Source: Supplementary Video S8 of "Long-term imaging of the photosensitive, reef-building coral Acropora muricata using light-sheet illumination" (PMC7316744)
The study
The authors built a wide light-sheet microscope for small living colonies of the coral Acropora muricata, which have many polyps and house symbiotic algae (zooxanthellae) in their tissue. They test how corals respond to different levels of blue excitation light.

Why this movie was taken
It is a close-up of a small region from a longer recording of one polyp and its surrounding tissue, imaged continuously with 488 nm light at low irradiance (9.2 mW/cm2). No dye or genetic label is used. The single greyscale panel shows the zooxanthellae, most likely by their chlorophyll autofluorescence (far-red emission; brighter means more signal). Sequential z-stacks were recorded from above; each frame is probably a projection of one stack. The parent recording lasts about 6 h; the file has 130 frames, so a few minutes per frame if evenly spaced. No clock or scale bar is visible in the first and last frames.

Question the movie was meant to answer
What happens to the position, arrangement and appearance of the zooxanthellae in the coral tissue during hours of continuous imaging at this light level?

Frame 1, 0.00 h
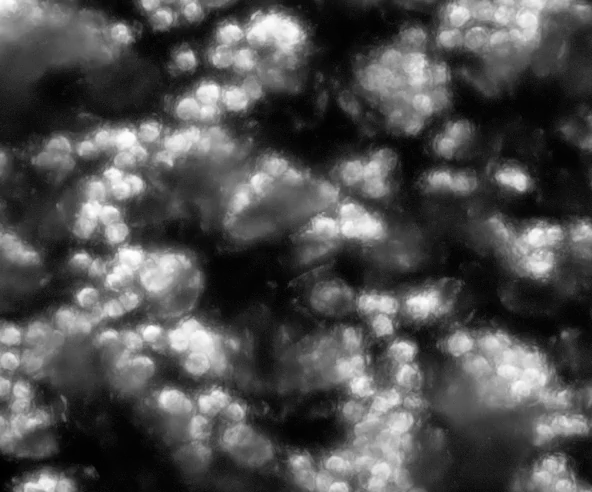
The zooxanthellae here are dinoflagellate algae (family Symbiodiniaceae) that in corals typically live inside gastrodermal cells, each enclosed in a host-derived membrane, the symbiosome. Normally the coral supplies inorganic carbon and nitrogen, and the algae return sugars and other photosynthate. Chlorophyll probably makes the contrast: the 488 nm light that excites it also drives photosynthesis, so the imaging beam is itself the stimulus. Too much light can overload photosystem II, generate reactive oxygen and lead to pigment loss or expulsion of algae. The experiment asks whether hours at this low irradiance disturb the partnership, or whether the host merely rearranges its algae as its tissue moves.

At the start the tissue is well stocked with pigmented algae. Many are distinct, round cells, gathered into chains and grape-like clumps, which probably follow the folded gastrodermis. The dark gaps lack detectable algae but may hold unlabelled host tissue or canal space. Hazy patches probably come from algae or scattered light at other depths. Left of centre, a rounded body several algae wide holds bright cells within a dimmer rim; it could be a swollen host cell, a tissue fold or a loose aggregate. Touching pairs could be neighbours or dividing cells. Strong fluorescence shows that pigment is present, not that photosynthesis is healthy, and one frame cannot reveal movement.

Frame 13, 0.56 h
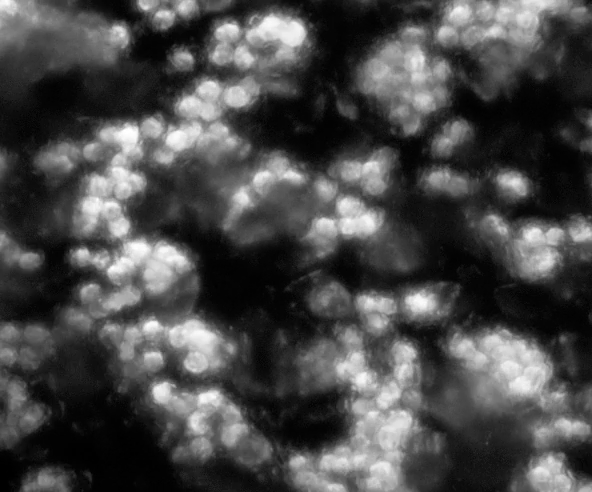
The neighbouring polyp is probably opening and throwing moving shade over this tissue, while the coral keeps its algae in place. The same chains and clumps can be followed throughout, and cells move by about a cell diameter or less, often with their neighbours, so slow contraction or relaxation of the gastrodermis is probably carrying algae that have no working flagella inside host cells. Some hazy clumps resolve into separate cells, probably as tissue changes depth.

The rounded body at left keeps its smooth outline, with algae packed to one side and a dim crescent opposite. This persistence favours a bounded compartment, such as a swollen host cell or tissue pocket, over a loose aggregate.

Algae at the lower left margin lose about a third to half of their signal within one frame at 0.33 h, largely recover at 0.42 h, and dim again at 0.47 h; those below the rounded body begin to fade near the end. Pigment cannot be lost and remade in minutes. In the wider recording of this colony (Video S7), the host's own fluorescence drops and returns in the same patch and frames, as tentacles extend nearby. Less excitation light explains this better than bleaching or sinking. No alga is clearly seen being expelled.

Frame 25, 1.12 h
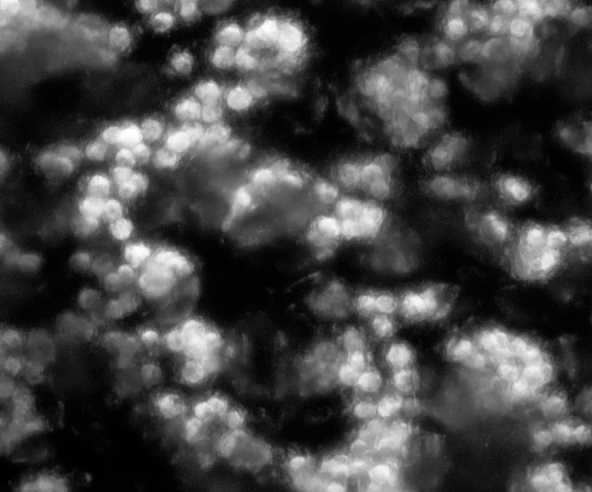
The coral's tissue gives brief, local twitches in this interval without visibly emptying of algae. At 0.79 h two upper clumps swell or blur for one frame, displaced by roughly a third of a cell, and mostly return in the next. A material veil passing over them is possible, but a short contraction fits better. Late in the interval, at 1.12 h, the large upper-right clump lurches again by a similar distance and loses its distinct cell outlines, while patches beside it hardly move. Between these moments the clumps barely move, and algae in the lower central column gradually separate into clearer, rounder cells. Such one-sided, short-lived changes suggest host tissue flexing and not uniform pigment loss.

The dimming noted earlier at the left margin has spread inward below the rounded body, mostly in the first ten minutes. The cells there keep their places and outlines, which argues against expulsion. Host fluorescence in the wider recording also falls there, so shade from the opened polyp's tentacles is the likeliest cause, although photobleaching or local pigment loss could contribute. The rounded body keeps its smooth edge and dim crescent, so its boundary remains intact through these shifts.

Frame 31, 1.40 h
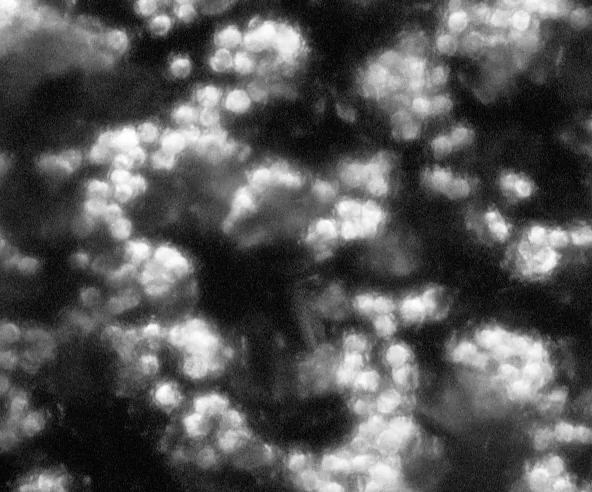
The coral keeps its algae in place while small patches of its tissue continue to flex and then settle. The upper-right clump, which had lost its cell outlines, begins to return within one frame and later shows separate round cells along its lower edge; the hazy groups below it resolve into pairs and short rows. This recovery supports the earlier idea of a brief movement: those algae were not lost. Around 1.30 h an upper clump shifts and returns, the lower part of the left chain dims, and an alga farther down, below the rounded body, sharpens and brightens. Such opposite changes in nearby cells argue against general bleaching; tissue movement and shifting tentacle shade probably both contribute.

At 1.35 h a large, smooth, blurred body covers the left margin, then leaves with the algae beneath undisturbed. It is unlikely to be a tentacle, because in the wider recording (Video S7) the polyp's tentacle tips stay outside this region and a second blurred patch appears elsewhere in the same frame. Drifting, chlorophyll-bearing material is likelier; it is far too large to be one expelled alga. The final frame turns abruptly grainier, with noise about three times higher, probably from weaker signal with stretched contrast, so its brightness cannot measure pigment.

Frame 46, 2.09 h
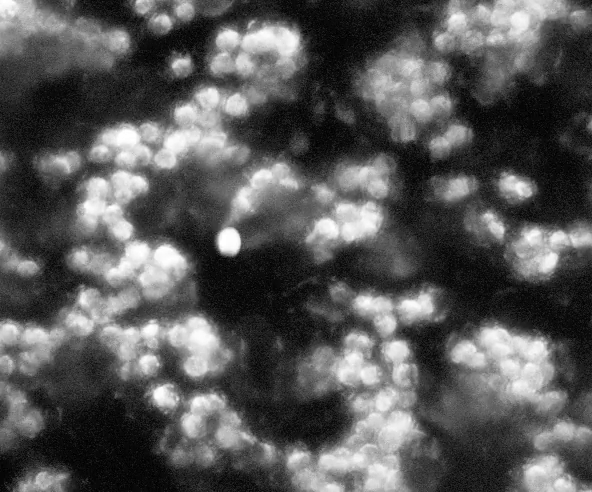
The coral's dimmed algae come back into view, which shows they were neither expelled nor permanently bleached. Beside the rounded body and near the left margin, faint groups brighten sharply at 1.91 h, fade by 2.05 h, and brighten again at 2.09 h in nearly their old places. Host fluorescence in the wider recording flickers in the same patch and frames as the polyp's tentacles change posture, so the algae are moving in and out of tentacle shade; a change in tissue depth is not needed.

At 1.63 h a rounded ball densely packed with algae lies over the upper left, and a smooth, dim body lies between two upper clumps. Both are gone by 1.67 h, leaving the algae below undisturbed. The ball gives strong chlorophyll signal but adds little host fluorescence, and no tentacle reaches this area, so a drifting clump of algae is more likely than a tentacle.

In the last frame one very bright, smooth oval, slightly larger than a resident, lies beside the central fold. It was absent one frame earlier and could be a free alga or another particle; no exit from the tissue is visible. Right of centre, one half of a short row of algae starts to fade between 2.00 and 2.09 h while host fluorescence there stays steady, so shade does not explain it.

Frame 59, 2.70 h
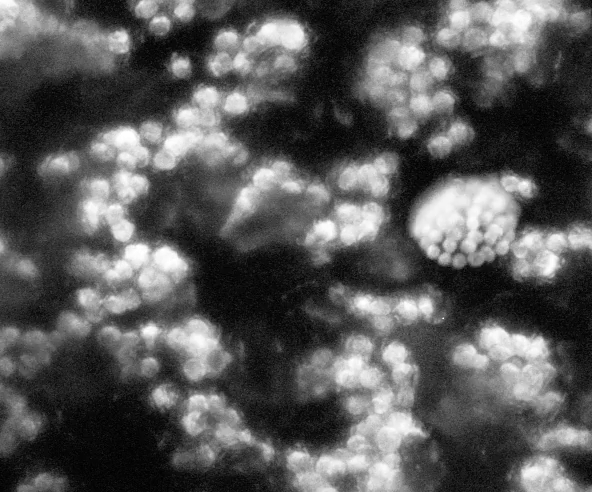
The coral loses signal from part of one small algal row in this interval, while the rest of its residents stay put and loose, algae-bearing material travels over them. Right of centre, the half of the short row that had begun to fade is nearly dark by 2.23 h, leaving one dim alga with faint flanks. Host fluorescence there stays steady in the wider recording, so shading is unlikely. Expulsion, digestion, or cells sinking or turning out of view remain possible; no exit is seen.

The bright oval is gone by the next frame, so it was most likely a passing particle. At 2.51 h a smooth-edged body packed with round cells, spaced more closely than the residents, lies over the lower-right tissue. It is gone one frame later; at 2.60 h the right-hand clump is veiled, and at 2.70 h a similar body sits next to that clump, which is clear again. The body spans about five algae, shows no stalk and adds little host fluorescence, and the polyp's tentacles do not reach here, so it is probably a drifting clump of algae. Acroporid corals expel both healthy and degraded algae even without heat stress [PMC4262390], but this body's source is not seen. Its smooth upper half may be motion smear.

The left-margin algae dim again together with the host signal, as expected from tentacle shade.

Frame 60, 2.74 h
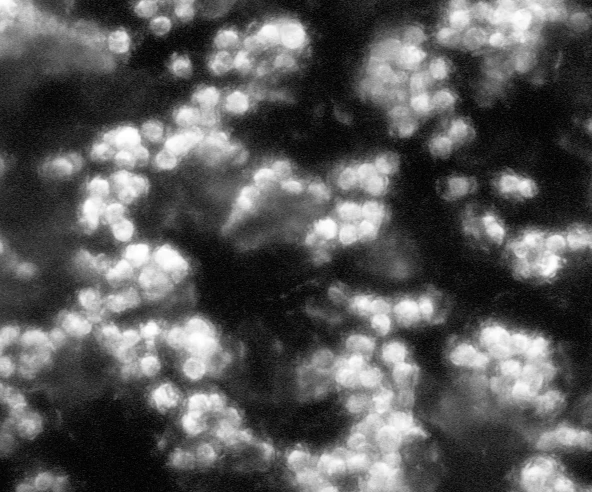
The algae-packed body leaves the tissue within a single frame step of a few minutes, and the coral's own algae remain where it lay. A pair that had been partly hidden at its edge is now fully visible. Beside this pair are a dim alga with a faint rim, which could be host cytoplasm or just blur, and a small bright group. All were already there before the body arrived, so they were covered and not dropped off by it. Neighbouring clumps kept their places, so the body was lying over the tissue and not budding from it. Departure this fast fits a drifting clump; its path was not captured, and the polyp's tentacles end well short of this place.

The left-margin algae that had dimmed again resolve into separate cells, as does one below the central row. The host's fluorescence rises in the same left-hand patch as one tentacle of the neighbouring polyp curls back in the wider recording, so the algae have probably come out of its shade. Contrast rescaled after the bright body left may add a little. No further resident loss is visible in this step.

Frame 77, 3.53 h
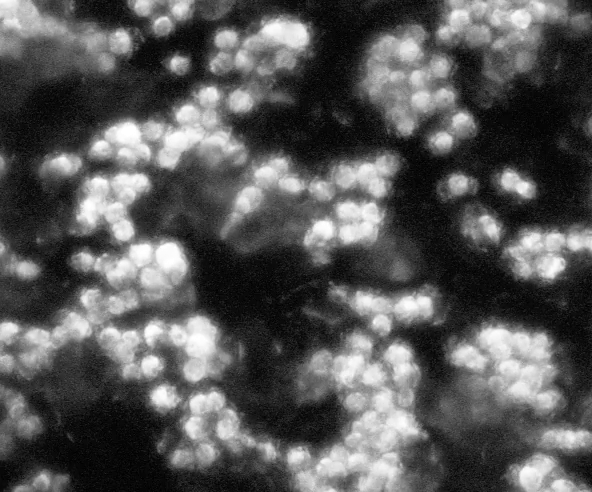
The coral goes through a quiet stretch, with its algae held in the same chains and clumps for nearly 50 minutes while loose particles pass over them. Its tissue still seems to flex, but slowly. In the large upper-right clump, a hazy side gradually resolves into separate round cells, and so do the algae lining the wedge-shaped fold at the centre. At the lower left margin, algae brighten strongly for a frame around 3.02 h and then fall back in place. Host fluorescence in the wider recording does the same, so a gap in tentacle shade explains this better than a depth shift or a pigment change.

Below the upper-right clump, a merged pair now shows as two round cells. Tissue tilting could have separated their outlines, so this is weak evidence for division.

Bright material touches the upper-left edge at 2.88 h, a small cluster of rounded cells appears at the left margin at 2.98 h, and a bright, smooth particle a little larger than a resident lies at the upper left at 3.07 h. At 3.35 and 3.40 h a very bright, two-lobed particle stays nearly in place there, then is gone by 3.44 h. Its stay suggests that it briefly stuck, perhaps in surface mucus. No resident is visibly missing after these visits.

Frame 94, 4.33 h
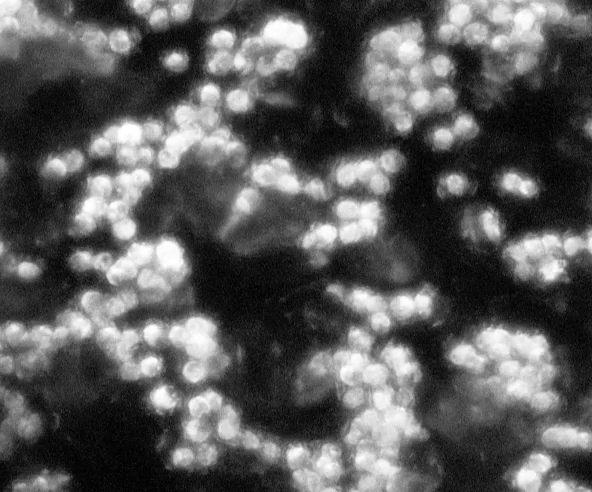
The coral again holds its algae in place, and after more than four hours of illumination its tissue shows no general depletion. Small, slow movements of the host tissue probably continue, since the large upper-right clump keeps resolving into separate round cells, as do the paired algae near the left margin, without changing neighbours. Several algae now show a brighter rim around a dimmer centre, as expected if chlorophyll marks the peripheral chloroplast typical of these dinoflagellates.

The clearest lasting local change is in the small isolated group right of centre. Its several bright spots gradually give way to one elongated bright cell, or a tight pair, beside a dim, hazy partner. Because the group keeps its place, turning or tilting of the tissue holding it is more likely than expulsion, but pigment loss in the dim part remains possible.

From 4.05 to 4.14 h a soft haze crosses the upper-right clump, and at 4.14 h a rounded, streaked body about five algae wide lies over the central gap. Both are gone by 4.19 h with the residents intact. The streaks suggest that the body was moving while the stack was recorded; its size and strong chlorophyll signal match the drifting, algae-packed bodies seen earlier.

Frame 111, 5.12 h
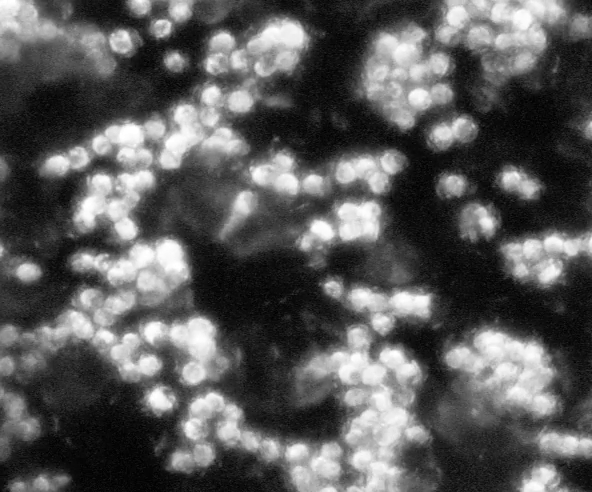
Large balls of algae sweep across the coral early in this interval, and the resident algae keep their chains and clumps afterwards. At 4.37 h scalloped rounded bodies cover the lower right. At 4.42 h a ball about five algae wide, packed with discrete round cells, lies over the central gap, with overlapping balls below it; by 4.47 h all are gone. The repeats in one frame are probably a single moving ball caught several times as the stack was scanned. At 4.60 h a scalloped fan at the lower left shows cells along its rim, and is gone by 4.65 h. The balls add strong chlorophyll signal but no host fluorescence, and tentacles do not reach this patch, so drifting clumps of algae are likely; a small alga-bearing animal is not excluded.

The host tissue reshapes slowly. The end cell of the row below the central fold becomes rounder and better separated. At the upper left, one alga now stands apart below its former group. The small group right of centre evens out into a compact, rounded cluster, which favours turning of its tissue over pigment loss.

The lower-left algae stay dim except for one bright frame at 4.98 h, when host fluorescence rises too, as expected from a gap in tentacle shade.

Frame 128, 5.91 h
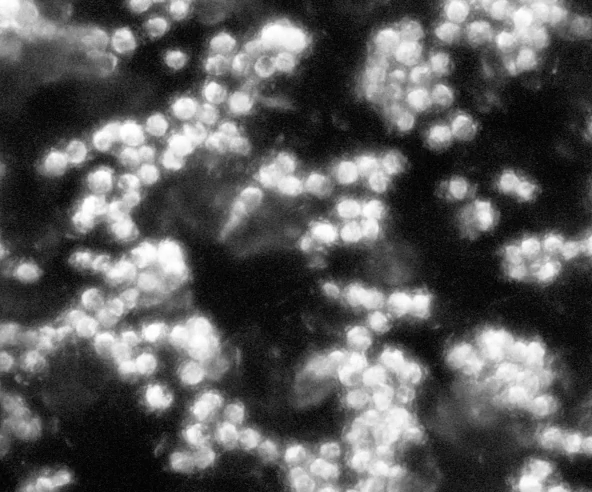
The coral ends nearly six hours of illumination with most of its resident algae in the same chains and clumps, so the host has retained them with only slow reshaping of its tissue. Along the upper-left chain, crowded algae gradually separate into rounder outlines, and a cell below the chain comes clear of its neighbours. Slow tilting or depth change probably exposes cells that overlapped; division is possible but not shown. The tapered group in the central fold keeps its round head and segmented tail, and the compact block to its right keeps its four cells, so neither gives evidence of division. The end cell of the row below, which had rounded up, now looks smaller and flatter.

Algae at the lower left margin brighten for single frames at 5.35 and 5.58 h and fall back at once. Host fluorescence rises with them in the wider recording, which points to passing gaps in tentacle shade and not to pigment gain or loss.

Bright rounded material lies at the upper-left margin at 5.21 h and on the upper-left chain at 5.40 h, and one bright, round, alga-sized particle lies below the upper-right clump at 5.44 h. Each is gone within a frame or two with the residents intact, so they were probably drifting. No general bleaching or resident expulsion is evident, although brightness alone cannot establish photosynthetic health.

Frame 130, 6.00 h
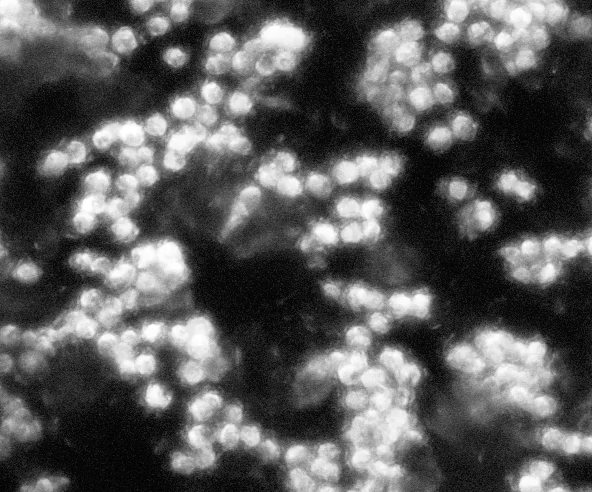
The coral reaches six hours with most of its algae in the same chains and clumps, and its host tissue is still making small movements. Just below the upper-left chain, algae that overlapped a few minutes ago now show separate, round outlines, most clearly the lowest two cells. This fits tissue tilting slightly, although some patches shift by less than a tenth of a cell. Over the same interval, a few algae at the lower left margin dim and lose their sharp edges in place. Host fluorescence falls there too in the wider recording, so tentacle shade is the likelier cause. The last frame is grainier, so its brightness says little about pigment. The tapered group in the central fold keeps its rounded head and segmented tail.

At 5.95 h a bright, lobed body lies at the upper left margin, and by 6.00 h it has gone, leaving the neighbouring residents intact. It is probably another drifting clump, since no tentacle reaches this area. At this light level the movie shows no general bleaching or mass expulsion of resident algae, but it does not measure their photosynthesis.

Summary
*Acropora muricata* typically houses its algae inside gastrodermal cells. The coral supplies inorganic nutrients and the algae return photosynthate. Here the probable chlorophyll signal follows the algae, while the excitation light also drives their photosynthesis.

From 0.00 to 6.00 h the main chains and clumps kept recognisable positions. Because algae inside host cells do not swim, their small, shared displacements probably record host tissue moving, with brief twitches of upper clumps near 0.79 and 1.12 h. Left-hand groups dimmed from 0.33 h and flickered back at 0.42, 1.91, 2.09, 2.74, 3.02, 4.98, 5.35 and 5.58 h. In the wider recording (Video S7) host fluorescence flickers with them as the polyp's tentacles move, so this is mainly tentacle shade. After 2.74 h tissue change was slower.

Loose bodies and particles crossed at 1.35, 1.63, 2.09, 2.51–2.70, 2.88–3.07, 3.35–3.40, 4.05–4.14, 4.37–4.42, 4.60, 5.21, 5.40–5.44 and 5.95 h, leaving the algae beneath intact. Several were balls packed with algae. Tentacles do not reach this patch.

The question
Mostly answered for position, partly for appearance. Most algae kept their position and clump membership while local spacing, sharpness and brightness changed. The tracking movie from the same experiment (Video S9) agrees, with most tracks at the low end of a 0–13.2 µm displacement scale. Recovery of dimmed groups argues against lasting bleaching. No mass expulsion is visible.

One local loss is visible. Right of centre, part of a short row fades from 2.00 to 2.23 h and does not return. An abrupt contrast change at 1.40 h prevents pigment measurement, and shade means that the algae did not all receive the same light. At higher irradiance (Video S10) the host tissue eventually tears, but that is another specimen at later times, so light's effect cannot be isolated here.

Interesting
1. The short row loses chlorophyll signal within about 15 minutes while host fluorescence there stays steady, so shade is unlikely. Expulsion, digestion or tilting out of view could explain it. The reduction is fairly certain, its cause is not. Full z-stacks with a host membrane label would distinguish these.

2. The drifting balls are about five algae wide, with cells packed more closely than the residents. They show strong chlorophyll but little or no added host fluorescence. They could be expelled algal clumps from elsewhere on the colony or small alga-bearing animals. I am fairly confident that they are not this polyp's tentacles, unsure of their origin. Faster imaging, or collecting and examining them, would tell.

3. A dim, rimmed round body in the central gap, wider than nearby algae at 0.00 h, is only haze by 1.40 h and has no clear outline afterwards. It could be a host cell, a degrading algal complex or a structure leaving focus. Confidence is low. Lysosome and membrane dyes with spectral imaging could identify such bodies.

